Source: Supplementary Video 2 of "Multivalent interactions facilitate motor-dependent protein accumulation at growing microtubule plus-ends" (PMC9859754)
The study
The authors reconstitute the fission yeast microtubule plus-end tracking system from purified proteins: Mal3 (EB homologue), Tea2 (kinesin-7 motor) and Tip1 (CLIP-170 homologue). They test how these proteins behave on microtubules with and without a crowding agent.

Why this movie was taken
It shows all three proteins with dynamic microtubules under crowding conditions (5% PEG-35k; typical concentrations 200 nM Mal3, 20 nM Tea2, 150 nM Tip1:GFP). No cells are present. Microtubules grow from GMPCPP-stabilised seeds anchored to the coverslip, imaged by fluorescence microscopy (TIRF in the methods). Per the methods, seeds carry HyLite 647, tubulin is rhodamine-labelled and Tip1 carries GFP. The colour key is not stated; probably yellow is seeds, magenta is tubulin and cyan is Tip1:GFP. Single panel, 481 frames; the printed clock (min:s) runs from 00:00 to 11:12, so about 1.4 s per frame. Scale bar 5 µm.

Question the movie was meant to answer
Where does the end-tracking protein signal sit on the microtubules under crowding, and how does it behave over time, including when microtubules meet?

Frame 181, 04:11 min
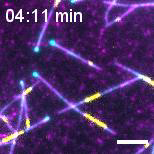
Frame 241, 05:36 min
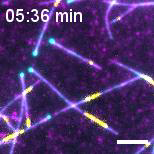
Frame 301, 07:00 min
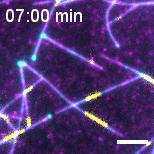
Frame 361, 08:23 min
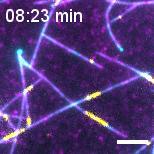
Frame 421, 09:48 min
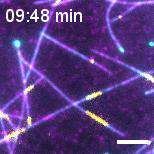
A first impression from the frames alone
A whole Tip1 body abandons its own plus end and runs along a second lattice. Seen: after resting at the contact for roughly 15 s, the round central body stretches into a streak, leaves its own end, and reaches the facing tip about 3.8 µm away within about 27 s (near 8 µm/min), then merges with the resident spot. Inference: on its own microtubule the motors have run out of track, while the new lattice offers free track, so the body should be pulled off the old end. End retention is then conditional, and merely touching another lattice can defeat it. Stretching without breaking fits a cohesive, deformable material.

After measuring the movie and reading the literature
Protein droplet moves onto a second microtubule
When a growing microtubule end touches the side of another microtubule, its droplet of end-binding proteins stretches out, moves along the new track to that track's growing end and fuses with the droplet there; the paper itself shows, names and measures this event.

What is untested comes first. No ATP-free or dead-motor control for transfer is in these movies or in the passages I read, so the pulling force and the 'run out of track' cause remain inference. Polarity is read from growing, Tip1-bearing tips.

The event itself is real. The central microtubule grows until its Tip1 body meets the side of the facing microtubule. The body stops at frames 302-305 and begins to leave at about 311, roughly 8-13 s after full stop or 30 s after first optical overlap. It draws into a streak, runs at about 9 µm/min to the recipient's own tip and merges there at about frames 331-336. The rear of the streak advances too, and the docked excess at the junction falls to about zero. Frames are continuous. Display clipping and noisy totals mean 'nearly all' is safer than 'whole'.

I followed four end-to-side contacts in this movie. Three of four show a streak along the recipient, and all three streaks run toward its inferred plus end. Two of the three stay compact and merge with a resident body. The third, a smaller body at the bottom, frays into several faint tracks and its speed cannot be told from ordinary lattice traffic. In the fourth contact, on the right, the body fades beside a seed and I cannot see where it goes. Videos 3 and 4 have no contacts and cannot test the point.

Motor-driven transport of a cohesive liquid-like body fits best for the reported event. One-way spreading and an advancing rear edge argue against passive wetting alone; a compact band, slower than single complexes, argues against separate loading of single complexes. Stretching without breaking holds for two of three streaks and is not a general rule.

None of this is new. Figure 1h of the source paper is this very event, and its legend describes transfer to another lattice, spreading, movement to the plus end and fusion. Video 2 is titled accordingly. The authors measured 47 such traces at a median of 7.2 µm/min against 13.8 for single complexes, and my value lies in their droplet range. A reviewer noted plus-end-only wetting and the authors say they changed the text. The nearest outside result I opened is track switching by single Kif15 motors. What I did not find reported is how long bodies wait before release and whether size matters; four contacts cannot settle that.

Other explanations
1. Passive wetting of the second lattice. For: the body spreads. Against: the rear edge also advances at about 9 µm/min, spreading is one-way, and the body re-collects at the tip. A reviewer made the one-way point and the authors say they changed the text. About 10% as the main mechanism; a contribution is likely.
2. Loss from the donor end and separate loading of small complexes on the recipient. For: fraying of the bottom body. Against for the reported event: a compact band slower than the single-complex median. About 7%.
3. The donor microtubule slides or bends along the recipient. Against: its tubulin line stays with its end at the junction. About 2%.
4. Splice, drift or display artefact. Against; the paper's own separate-channel panels show it. Under 1%.

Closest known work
PMC9859754 (source; opened): same event and same reading, with droplet speeds. Left over: dwell time before release, and the fraying of a smaller body, from a handful of contacts.
PMC3965211 (Kif15 track switching; opened): single motors switch microtubules at intersections and dwell at plus ends; differs in being single tetramers and not a condensate.
PMC9859758 (Kar9 +TIP body; opened): end-bound liquid-like bodies fuse and split in cells; no transfer along a second lattice in the passages read.
PMC6216294 (Tea2/Tip1/Mal3 displaced at cell ends; abstract only): loss of the complex from a plus end, but through Klp5/Klp6 invasion.

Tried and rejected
Mass balance as proof of complete transfer: clipped channels, different masks give different totals. Automatic peak tracking over the whole run: jumps to the resident tip. Bottom event speed as confirmation: matches background traffic. Right-hand contact as a fourth transfer: body fades beside a seed, destination not visible; it counts neither for nor against. Videos 3 and 4: no contacts. Recovery of a body at the donor end: overlap of two lattices prevents a reading. Size against dwell: 4 contacts, too few.

